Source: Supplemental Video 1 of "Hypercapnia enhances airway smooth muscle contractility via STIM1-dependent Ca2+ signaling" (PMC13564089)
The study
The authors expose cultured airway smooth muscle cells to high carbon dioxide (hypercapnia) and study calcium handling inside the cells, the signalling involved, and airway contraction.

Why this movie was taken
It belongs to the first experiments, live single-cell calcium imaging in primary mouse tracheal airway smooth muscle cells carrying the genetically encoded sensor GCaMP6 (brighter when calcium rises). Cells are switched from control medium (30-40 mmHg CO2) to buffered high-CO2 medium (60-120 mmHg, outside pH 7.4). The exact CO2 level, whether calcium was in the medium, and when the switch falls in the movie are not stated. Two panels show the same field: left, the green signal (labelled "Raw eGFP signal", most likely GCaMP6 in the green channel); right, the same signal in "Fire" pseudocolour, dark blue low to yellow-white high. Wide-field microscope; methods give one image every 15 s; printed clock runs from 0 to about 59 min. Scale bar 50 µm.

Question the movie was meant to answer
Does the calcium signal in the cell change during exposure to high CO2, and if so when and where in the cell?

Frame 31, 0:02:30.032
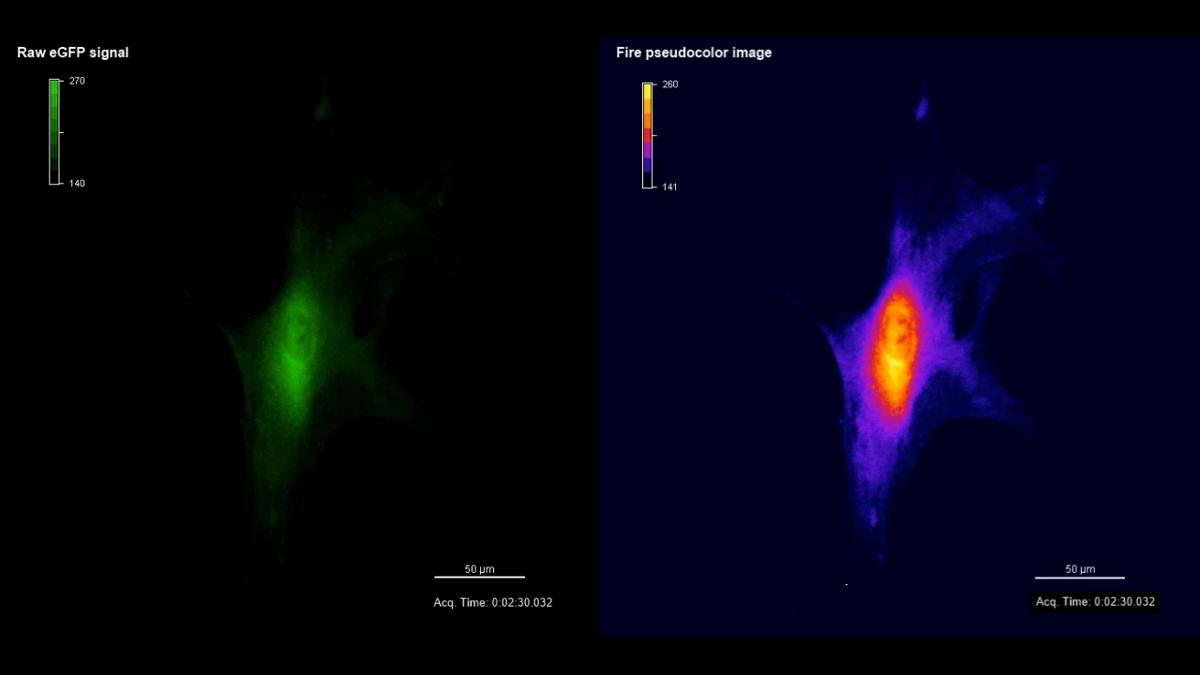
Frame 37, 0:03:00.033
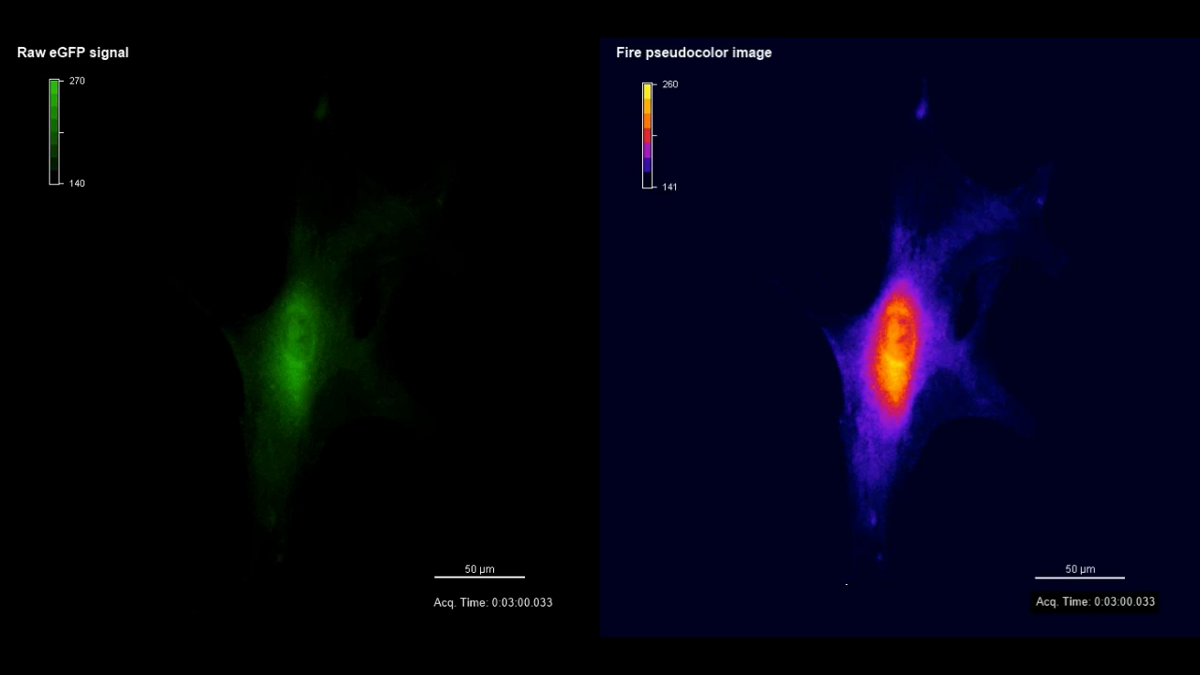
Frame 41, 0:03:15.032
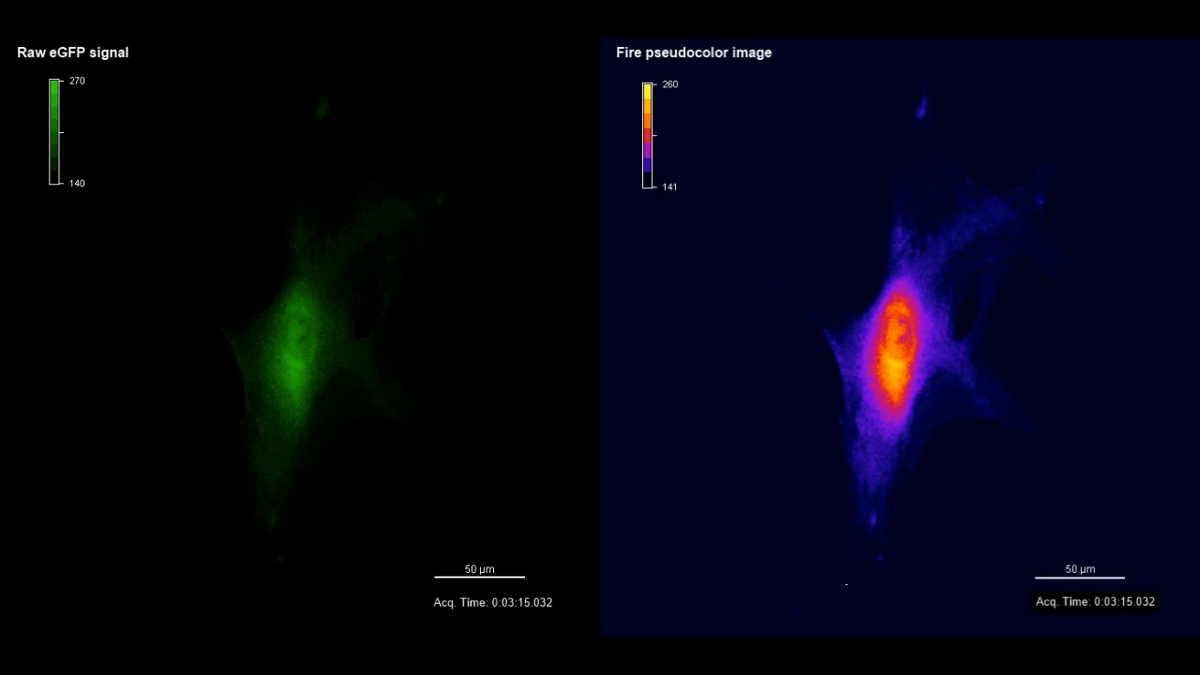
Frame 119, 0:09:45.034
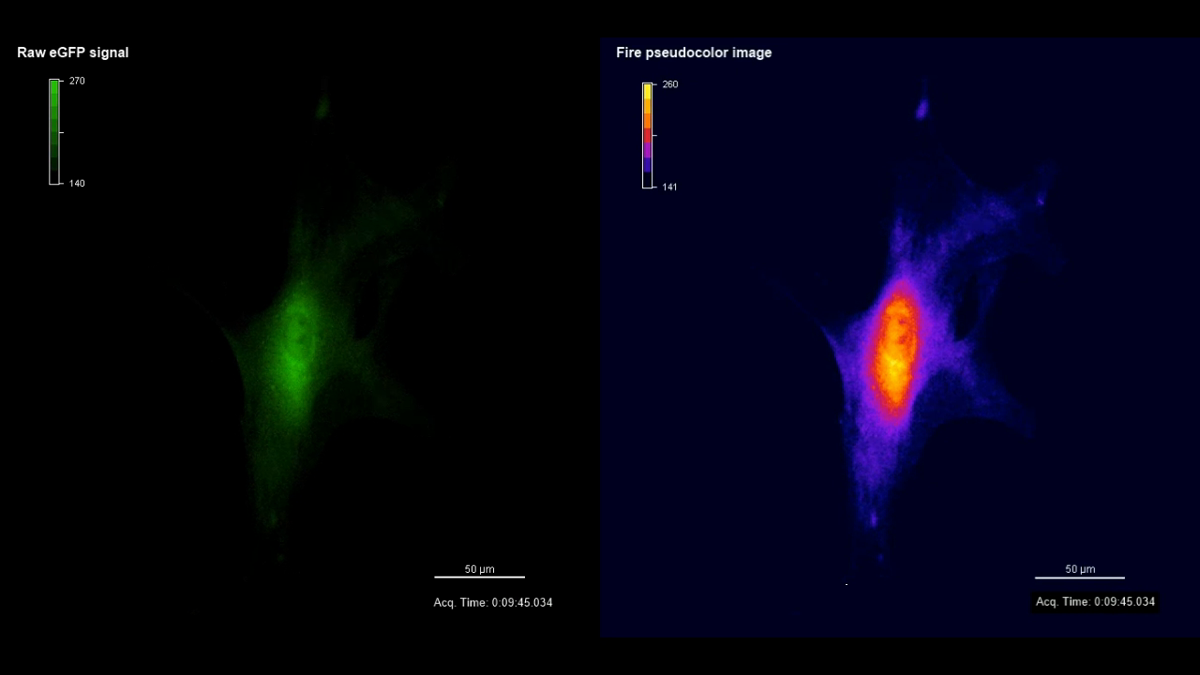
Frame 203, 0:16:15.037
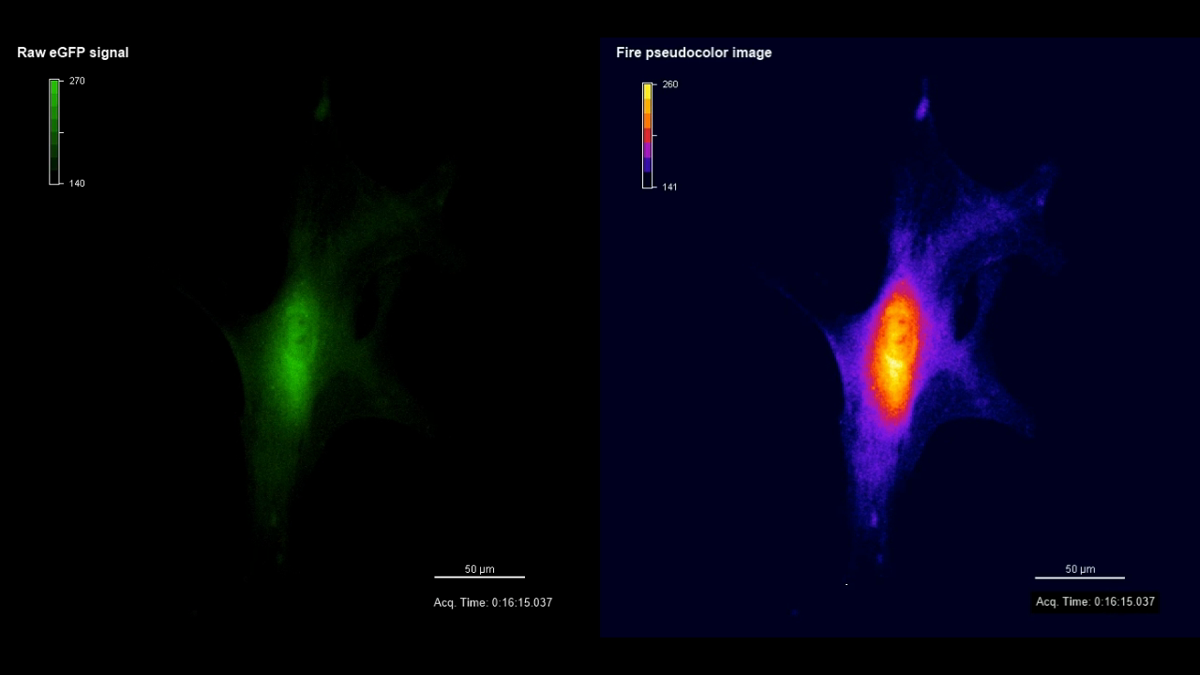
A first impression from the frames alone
Abrupt cell-wide GCaMP6 dip from a flat baseline, with slow recovery. Seen: the signal is flat to 2:15, then falls everywhere together, with the nucleus about a quarter down by about 4:15 to 4:30, and returns to its start at about 14 to 15 min. No front crosses the cell and nuclear detail stays sharp. Known: CO2 crosses membranes quickly, acid dims GCaMP-type sensors, and cells restore pH over minutes. Inference: the dip may be an optical readout of the CO2 acid load, marking the otherwise unstated switch. If so, the early part of any calcium trace is contaminated by pH. A real early fall in calcium would be equally notable, because the expected effect of such a stimulus is usually a rise.

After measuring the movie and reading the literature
High CO2 briefly dims the cell's calcium sensor
In the one cell filmed, the whole cell dims together by about a fifth some two and a half minutes into the movie and recovers by about 15 minutes; the paper already reports this as a short fall in calcium linked to acid inside the cell, but the acid may instead have dimmed the sensor itself, which the movie cannot decide.

What would decide the cause is missing: no pH was measured in this cell, no mock exchange was found, and no calcium-blind protein of matching pKa was used. The nearest test, the authors' EGFP control, came out flat and so speaks against pH dimming, though weakly.

The dip itself is real in the one cell filmed. The signal is flat to 2:15, falls from 2:30, is lowest at 4:30 and returns to its start at about 15 min. All 60 measurable blocks of the cell dim by more than 10%. Position, outline and nuclear detail are stable; detail in one process falls 8%.

The display suggests a 25% loss in the nucleus and 40-45% in processes. Most of that difference is the display floor. After fitting a floor offset, blocks fall to 0.805 with SD 0.014, against baseline noise of 0.009. The nucleus falls slightly more and the top tip less, so uniformity is close but not perfect. Half-fall times agree to about one image, so no front is resolved. The late rise is clearly uneven (1.14-1.73), which shows that the method can find regional differences.

Uniform dimming fits either a change in sensor brightness or an even calcium fall. In other cells the paper measured pH falling from about 7.4 to 7.1 at 5 min and recovering, and at outside pH 7.2 both acidity and low GCaMP signal persisted. GCaMP6m titrates at 7.10 with calcium and higher without. If GCaMP6s is similar, 0.12-0.25 pH units explain a 20% dip, while EGFP would lose about 4% at 0.3 units. Flat EGFP therefore does not exclude pH dimming. Against it, the two ~120 mmHg conditions had similar pH at 5 min but very different dips, the smaller one (about -0.08) below what pH alone predicts, and 2-APB blocked recovery. I put pH dimming as the main part at 0.6 and real calcium fall at 0.28.

As a marker of the medium switch, the dip lags: Methods give 30 s of baseline, and the plotted average also starts to fall about 2 min after time 0.

The paper cites this video for the dip, plots it and links it to acidification. CO2 dimming GCaMP in smooth muscle through acid was already described in mouse brain. Figure 1A could not be opened. What remains is a caution about one control, so interest is low.

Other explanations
True calcium fall caused by acid, as the authors say: for, flat EGFP and 2-APB; against, pH alone is large enough and the control has the wrong pKa. Near-uniform dimming fits this equally well and does not separate the two. As the main part: 0.28; a mixture is likely. Medium-exchange, temperature, lamp or focus artefact: for, no mock exchange found in text or supplement, and background is clipped to zero so lamp change cannot be tested; against, stable detail, position and area, flat EGFP under high CO2, persistent low signal at outside pH 7.2. 0.09. Swelling or retraction: outline unchanged; 0.03. Bleaching: rejected, flat before and recovers.

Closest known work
Source PMC13564089 (opened): same dip and pH link, opposite view on quenching. Nearest other: PMC11369082 (opened): 10 s of 20% CO2 in mice lowered GCaMP6/8 fluorescence in smooth muscle and all other cells of the brain arteriole unit, ascribed to acid rather than calcium; differs in tissue, time scale and no pH 7.4 buffering. PMC5300113 (opened): GCaMP6m pKa values; warns that 0.2 pH units shift saturated signal by 17%. PMC8660884 (opened; statement in abstract): all genetically encoded calcium sensors are pH sensitive. Left as new: only the argument that EGFP is too weak a control for this dip, and the near-uniform scaling in one cell.

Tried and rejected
Drift, focus loss, retraction, missing images, saturation, bleaching and a travelling front. Purely additive background drop: bright pixels lose about 33 grey levels, dim ones about 6. Larger loss in thin processes: traced mainly to the display floor. Lamp check on background: impossible, clipped to zero. A static dot did not dip but may be a hot pixel and is not used. Uniformity as proof of pH rather than calcium: dropped, both predict it. Searches gave no closer paper.

